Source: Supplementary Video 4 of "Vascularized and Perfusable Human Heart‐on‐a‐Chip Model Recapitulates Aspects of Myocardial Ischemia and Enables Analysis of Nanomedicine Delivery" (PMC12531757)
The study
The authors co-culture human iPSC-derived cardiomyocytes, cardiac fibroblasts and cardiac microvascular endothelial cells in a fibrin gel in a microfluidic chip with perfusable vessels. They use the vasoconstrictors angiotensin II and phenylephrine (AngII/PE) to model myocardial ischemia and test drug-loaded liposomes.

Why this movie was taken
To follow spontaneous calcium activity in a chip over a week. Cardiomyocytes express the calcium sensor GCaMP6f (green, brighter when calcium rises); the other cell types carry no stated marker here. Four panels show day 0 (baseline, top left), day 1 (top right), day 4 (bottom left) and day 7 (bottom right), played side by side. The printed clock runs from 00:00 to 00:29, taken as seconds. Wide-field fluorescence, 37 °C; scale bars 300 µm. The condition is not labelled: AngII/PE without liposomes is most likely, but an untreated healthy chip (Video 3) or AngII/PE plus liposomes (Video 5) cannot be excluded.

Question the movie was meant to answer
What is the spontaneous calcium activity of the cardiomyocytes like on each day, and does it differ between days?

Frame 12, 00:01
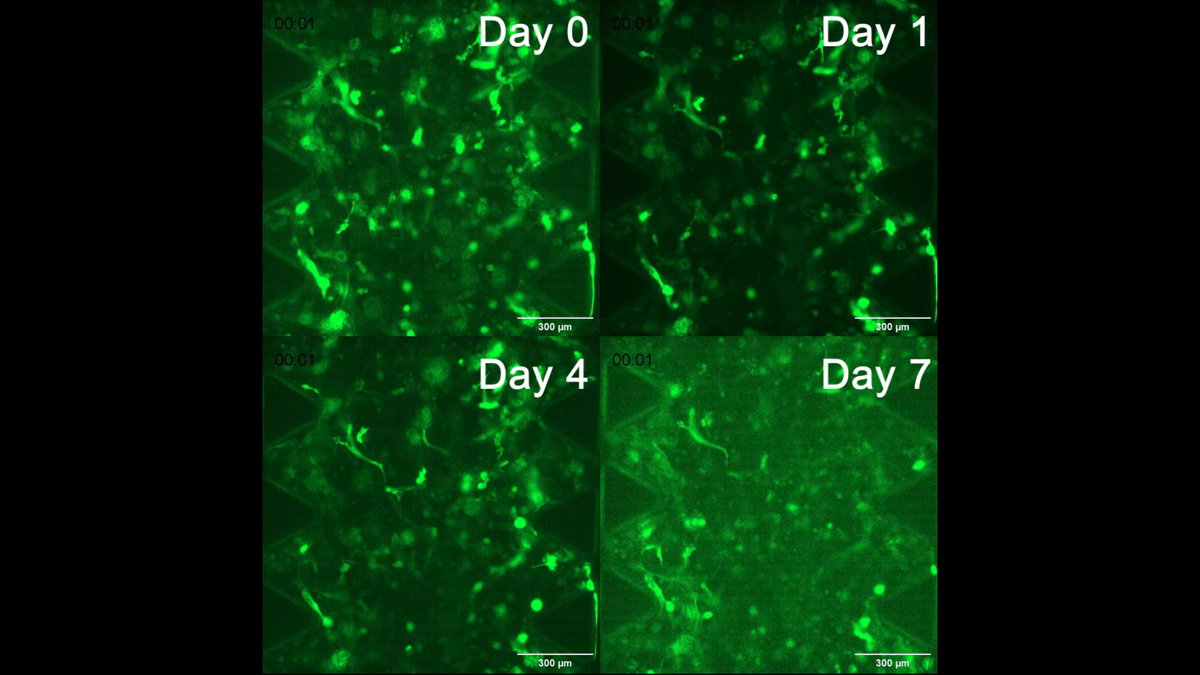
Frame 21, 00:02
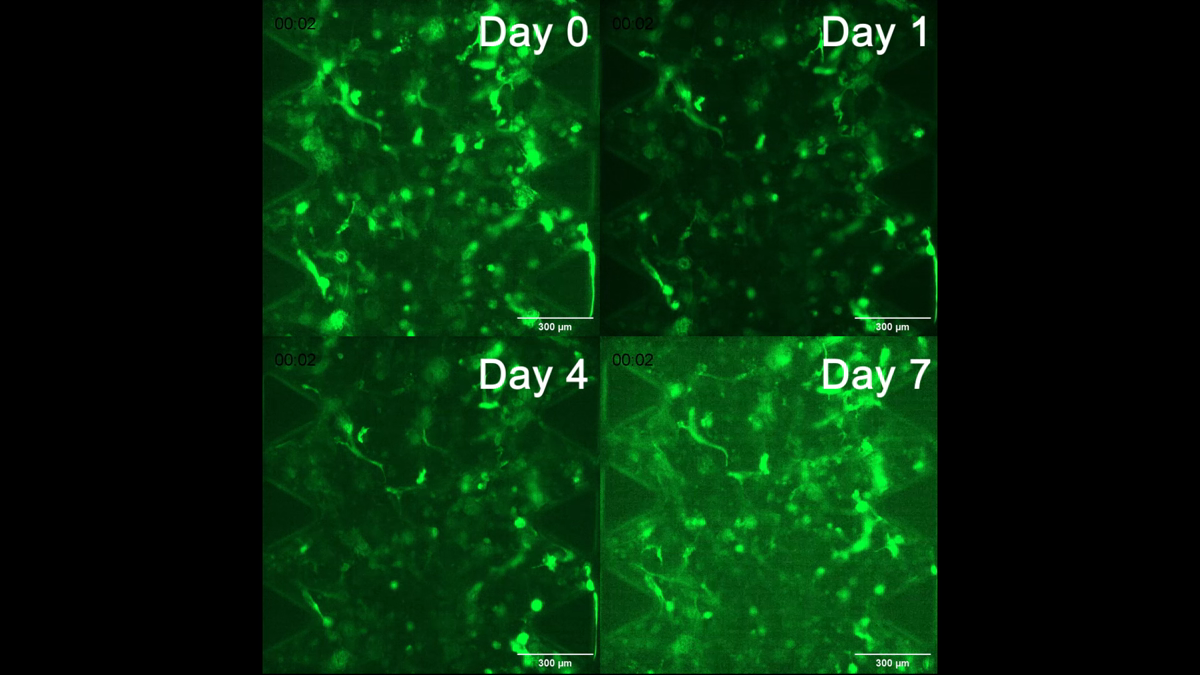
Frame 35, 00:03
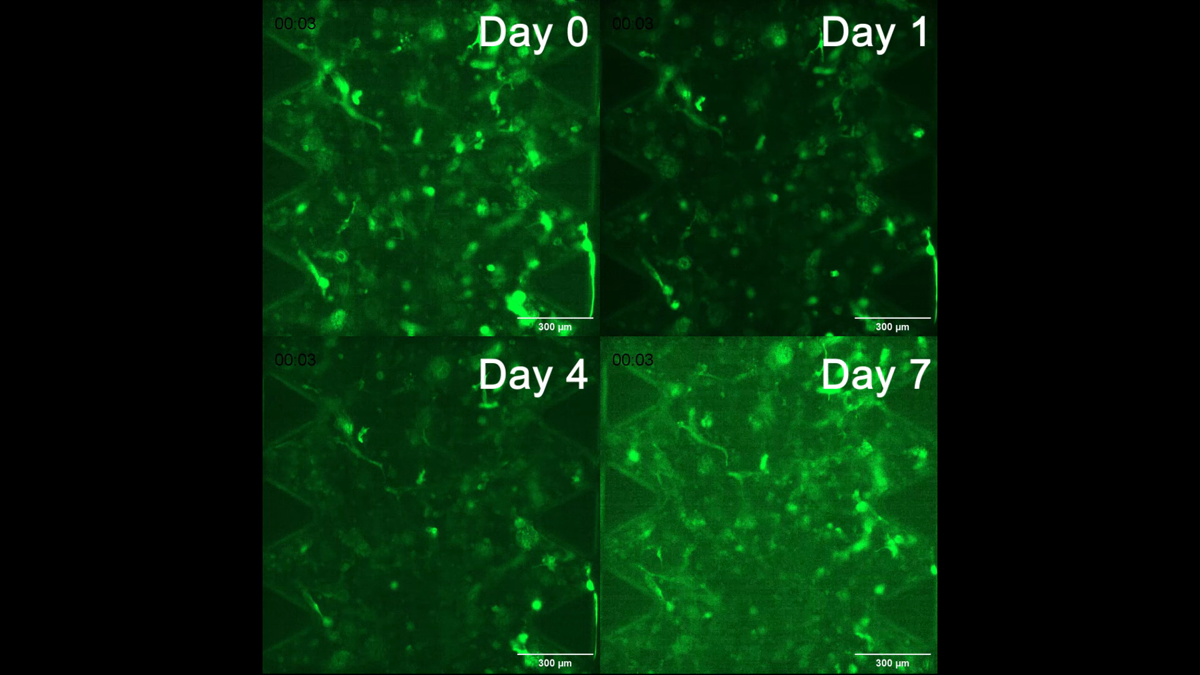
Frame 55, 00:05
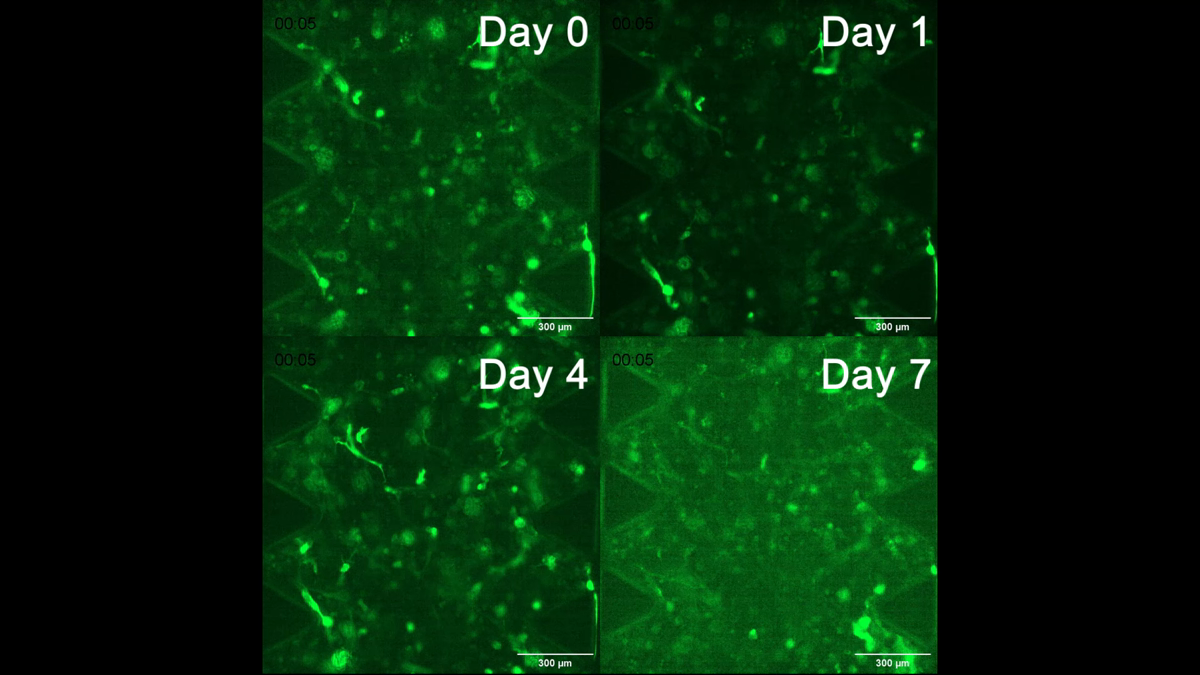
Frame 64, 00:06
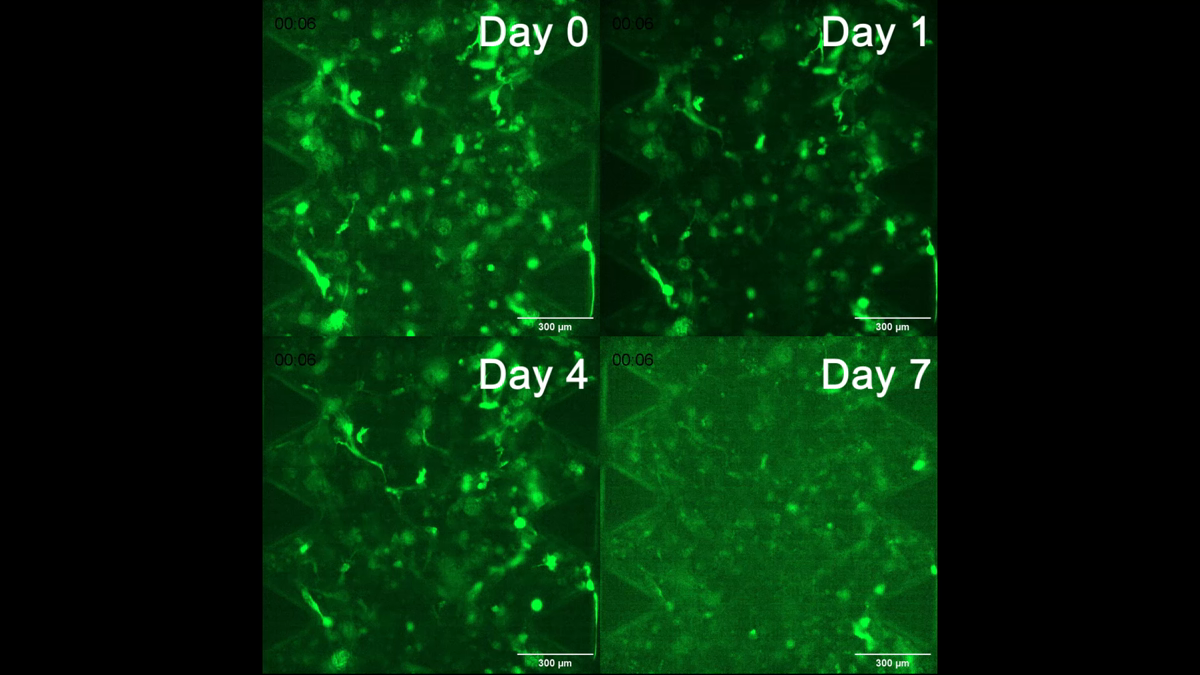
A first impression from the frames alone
Possible one-way block: a wave crosses from left to right, but four right-sided waves die at the same border. Frames: the first day 7 wave passes from the forked cell through the middle to the right. Four followed right-sided waves reach central cells, the cell beyond the tail or the large dim cells below the forked cell, then stop. The left group has rested for many seconds, so ordinary refractoriness is an unlikely cause. Established: a mismatch between current source and load can block one direction only, and one-way block is a prerequisite for re-entry. Inference: the border has become asymmetric. Only one left-to-right crossing was recorded, so direction is confounded with time.

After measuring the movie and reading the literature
Possible one-way block in a heart chip
On day 7 in one heart-on-a-chip, the only wave that started on the left crossed to the right, while all four filmed waves from the right (and a fifth inferred from just before filming) stopped at the same border, but with one crossing and no pacing a true one-way block is not proven.

What cannot be shown comes first. There is one left-to-right crossing in one chip, nobody paced either side, and the cause of the border is unseen.

The first reader's description is right. On day 7 a wave climbs from the lower left to the forked cell (half-rise at frame 10), then the cell beyond its tail (13.9), then the right column (17.0). The four later filmed waves begin on the right, reach that same cell, and stop. Of 30 left sites, 29 are silent in all four (below 20% of their first rise); the exception lies on the centre side. All 50 right and central sites fire every time.

Was the first wave a real crossing? Central cells fired before the right column, the reverse of every later wave, and the right beat came about 3-4 frames early and then resumed its 56-frame interval. In another chip, two independent groups keep their own rates instead.

The reader worried about time. Residual calcium in the first frames suggests a right-to-left beat about 37 frames earlier, while the left held a median of only 1.7% of its rise where 31-46% would be expected. Four of 30 left sites were above 10%. So one failure probably preceded the crossing, but it was not filmed. Without it, simple failure of the left tissue after its only beat would remain open. Refractoriness is unlikely: later waves came 70-240 frames after that beat, and this tissue cycled every 54 frames on day 4.

The border has a history, though not a simple one. On days 0, 1 and 4, 15 of 15 measured left-led waves crossed. From day 0 to day 4 delay grew on three of three routes (0.1 to 6.9, 1.7 to 8.5, 2.9 to 6.0 frames), while neighbouring stretches did not slow. On day 7 two of the three routes were quicker than on day 4. Right-to-left conduction was never tested before day 7, so the asymmetry may not be new.

A weak, direction-dependent junction fits best. The right group's readiness to fire, or one lucky passage, remains possible. No re-entry was seen.

Seconds should not be trusted: Methods and Figure 6B imply 10 ms frames, the clock 100 ms.

The paper measures rates, amplitudes and variability, not direction or block. One-way block is known in patterned human iPSC sheets under fast pacing (PMC6610482). What is left as new is a spontaneous example in 3D with four days of views of one border, in a chip whose AngII/PE label is inferred.

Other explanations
1. Readiness to fire: the right was ~53 of 56 frames into its cycle and needed a small push; the left was quiescent and harder to excite. For: advance of only ~3-4 frames. Against: the left fired by itself about 30 frames after the inferred failure. Would look one-way without a structural cause. ~0.3.
2. Intermittent two-way block passing one wave by chance. For: n=1; if the one success fell at random among six waves (five if the inferred wave is dropped), it falls on the left wave with probability 1/6 (1/5). ~0.2, overlaps with 1.
3. Two unconnected groups coinciding. For: the other movie's day 7 has independent rhythms, left every 94 and right every 63-64 frames. Against: order in the centre reversed starting at the border, then a reset of right timing. ~0.15.
4. Left tissue inexcitable after wave 1 (light damage or decline). Explains the 4 filmed failures; only the inferred earlier failure speaks against it. ~0.15.
5. Refractory left group. Against: rest in frames and recovered calcium. <0.05.
6. Splice, scaling or focus artefact. Against: checks. <0.02.
These overlap and need not sum to one.

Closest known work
Nearest: PMC6610482 (opened by passages). Atrial-like human iPSC cardiomyocytes in a narrow-to-wide pattern; rapid pacing gave delay, 2:1, regional, unidirectional and omnidirectional block, worsened by fibroblasts. Same: human cells, delay and unidirectional block. Differs: patterned 2D sheet, fast pacing. Left as new: a spontaneous, unpaced, unpatterned 3D case with the same border seen on four days.
PMC4201087 (opened by passages): review of why expansions block one way, and that partial uncoupling can reverse one-way block, so weaker coupling alone need not explain this case.
PMC10920281 (opened by passages): myofibroblast coupling slows or stops rat conduction.
PMC10480244 (opened by passages): human myofibroblasts alter iPSC cardiomyocytes; no one-way block found in passages.
Search listing only: PMC12477673, intermittent graft-host coupling; PMC5929561, conduction via fibroblasts in spheroids.

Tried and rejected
Rejected: splice and saturation artefacts in the main movie (the same test found a real splice in other2 day 1 at frames 72-73). Rejected: hidden left responses to later waves, by counting sites.
Narrowed: "seamless on day 0 then steadily worse" is wrong as a general claim; the lower route already took 2.9 frames on day 0, and day 7 is faster than day 4 on 2 of 3 routes. "Five failures" is now four filmed plus one inferred.
Not used: automatic registration between days was unreliable, so cells were matched by eye; T-cell boxes on day 1 and one day 4 beat are noisy; the tile raster counted 78-101 left tiles in later windows, with no matched controls and border cells included, so it speaks weakly against silence and was replaced by the site count. Large dim cells at the border fired with the left on day 4 but from the right on day 7, so the border is not fixed to the cell. Other2 day 7 looked like one-way block but has two independent rhythms.

